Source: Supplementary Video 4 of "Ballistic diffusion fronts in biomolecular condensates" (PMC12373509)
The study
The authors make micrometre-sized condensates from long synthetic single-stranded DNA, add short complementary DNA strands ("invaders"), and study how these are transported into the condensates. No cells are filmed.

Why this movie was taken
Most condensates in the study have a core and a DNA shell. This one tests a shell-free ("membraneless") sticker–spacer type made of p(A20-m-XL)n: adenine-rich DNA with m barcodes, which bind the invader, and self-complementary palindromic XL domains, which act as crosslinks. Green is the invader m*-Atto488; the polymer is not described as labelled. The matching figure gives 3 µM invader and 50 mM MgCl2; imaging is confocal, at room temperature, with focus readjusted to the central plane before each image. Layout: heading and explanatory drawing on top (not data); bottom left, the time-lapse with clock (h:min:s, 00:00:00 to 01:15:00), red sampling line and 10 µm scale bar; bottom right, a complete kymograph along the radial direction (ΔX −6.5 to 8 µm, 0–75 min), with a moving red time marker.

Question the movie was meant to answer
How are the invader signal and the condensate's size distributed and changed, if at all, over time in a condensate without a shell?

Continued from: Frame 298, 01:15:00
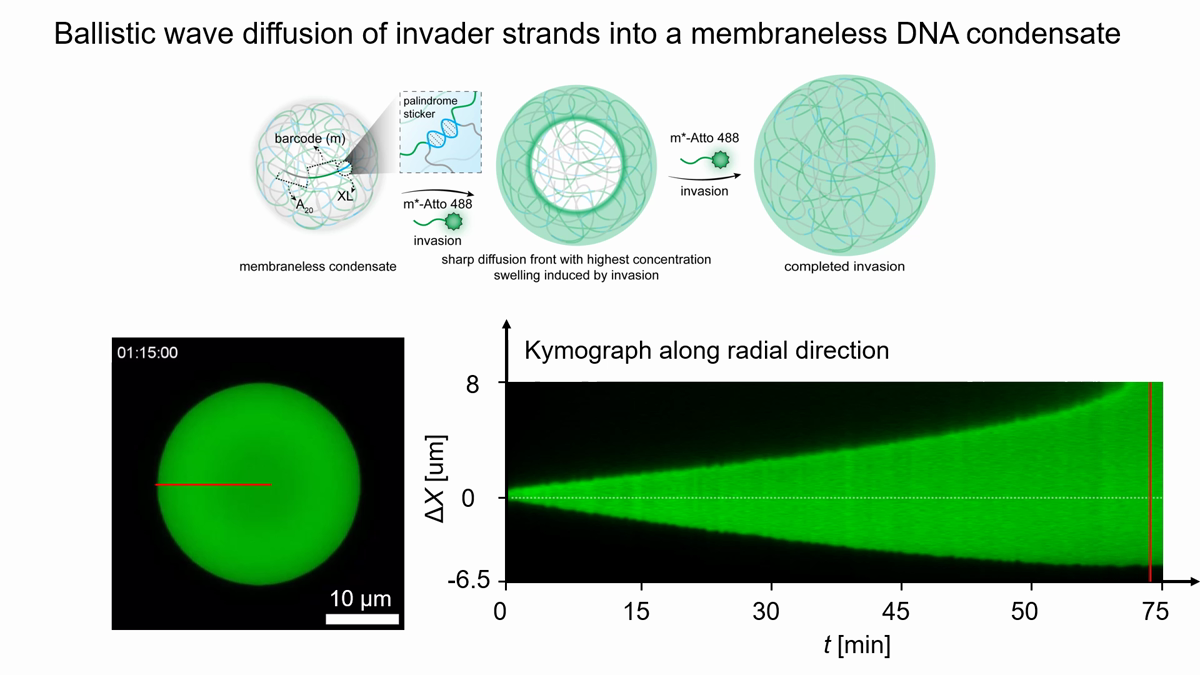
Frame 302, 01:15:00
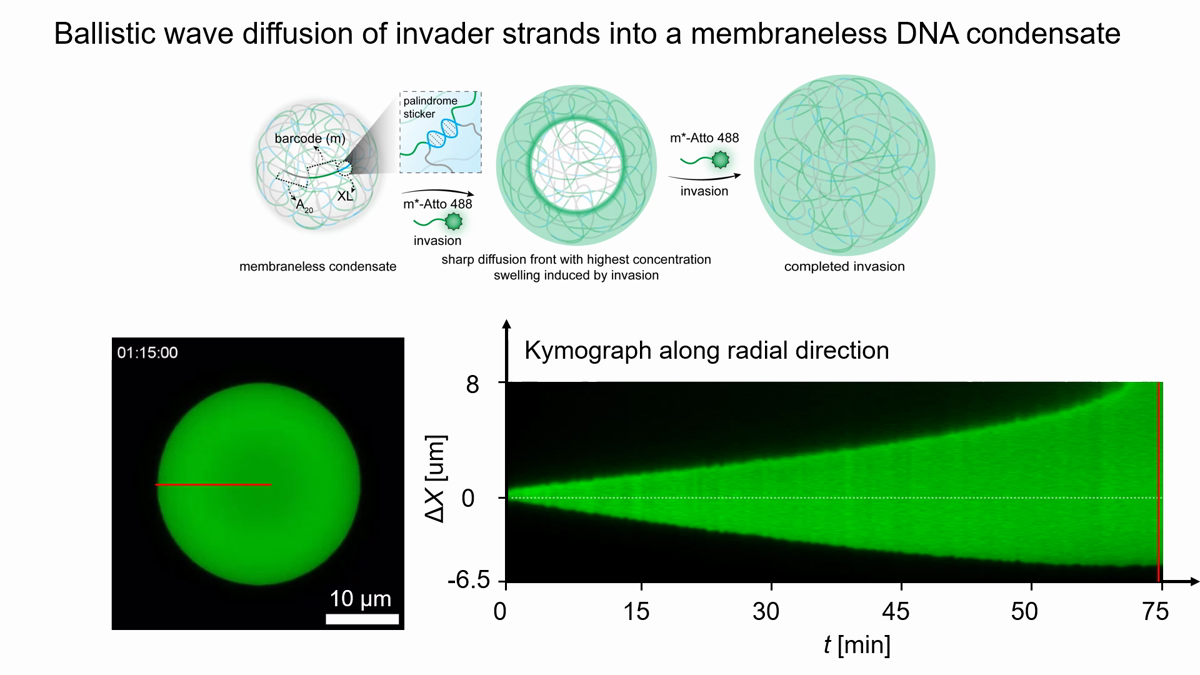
The condensate shows no new behaviour, because its image and clock are still held at 01:15:00 and only the kymograph marker moves to the end of the record. This stillness is not evidence of equilibrium: the last real evidence is the few minutes after the front closed, when the fully invaded network kept its diameter and only its centre still dimmed slightly.

The finished kymograph does support one distinction. The outer boundary had nearly levelled off by about an hour, while the inner front was still advancing and speeding up. Swelling and invasion are therefore coupled but not locked together, probably because the last core held little polymer, about 3% of the starting volume at 59 minutes, and its expansion added little to the radius.

The invader signal reports where strands accumulate, not whether they are bound or mobile. Hybridisation to m barcodes remains the best explanation for the sharp front, but whether every central barcode is filled, and whether invaders stay bound, would need bleaching-recovery or washout experiments.

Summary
A cell-free droplet of long single-stranded DNA, held together by palindromic XL contacts, takes up the short invader m*-Atto488. The invader most likely hybridises to the m barcodes. Arriving strands seem to be captured at the first free barcodes, so the polymer fills behind a sharp front.

At 00:00:00 invader occupies a rim just under 1 µm wide on a condensate about 17.5 µm across. By 00:21:30 the layer is about 4.5 µm thick, the unlabelled core about 13 µm and the whole about 22 µm. If spherical and uncompressed, more than half the original polymer volume is already invaded. At 00:59:00 the core is between 5 and 5.5 µm and the whole about 27 µm. The core disappears near 71 minutes, briefly leaving a brighter spot that fades, and the condensate ends near 27.5 µm, nearly four times its volume at clock zero and still round. Duplex stiffness, charge and water uptake probably drive swelling. XL contacts presumably persist or re-form. The stills after 01:15:00 are held frames.

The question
The movie answers clearly for this one condensate. Invader starts as a peripheral rim, moves inward as a sharp, slightly brighter front around a dark core (00:21:30, 00:59:00) and labels the whole interior by 01:12:00. Meanwhile the outer boundary expands from about 17.5 to 27.5 µm, levelling off after about an hour. The layer thickens almost linearly, near 0.17 µm per minute for an hour, and does not slow early as simple diffusive filling would. Thus a shell is not needed for a sharp, steady front with swelling; a shelled condensate in the paper's Video 1 behaves alike, though its front is much brighter than the layer behind it, against only a few per cent here. In glassy polymers, a sharp front at constant speed between a dense core and a swollen layer is known as type II diffusion [PMC5312762]; the resemblance is suggestive, not proof. The mechanism is only partly answered: binding, the rate-limiting step and full barcode occupancy are inferred, without replicates or a non-binding control.

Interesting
First, the front speeds up from roughly 0.08 to about 0.3 µm per minute near closure. Supply converging on a shrinking core could explain this, as could loosening of the last dense polymer. The acceleration is clear, its cause uncertain. In the paper's Video 3, condensates at 15–20 mM magnesium fill within minutes behind blurred fronts, which hints that the dense state of the network sets the pace. Varying condensate size, invader concentration and magnesium in this shell-free type would test it.

Second, the layer gains about three times the volume the core loses at first, but nearly seven by 00:59:00, so older network probably keeps relaxing as XL contacts rearrange, or a stiff core restrains it. The layer's signal falls far less than such dilution predicts, so barcodes may still be filling behind the front, unless the display or dye quenching hides the change. I am moderately confident; flattening or core compression would alter the ratios, although in Video 2 a polymer label in the core stays steady for most of invasion. Labelled polymer, three-dimensional stacks and stronger XL domains would test this.

Third, the centre ends slightly dim after its bright spot fades. Barcodes there may be unfilled, polymer less dense, or light lost through the thick middle. Confidence is low. A separately labelled polymer, longer imaging and bleaching-recovery would help.

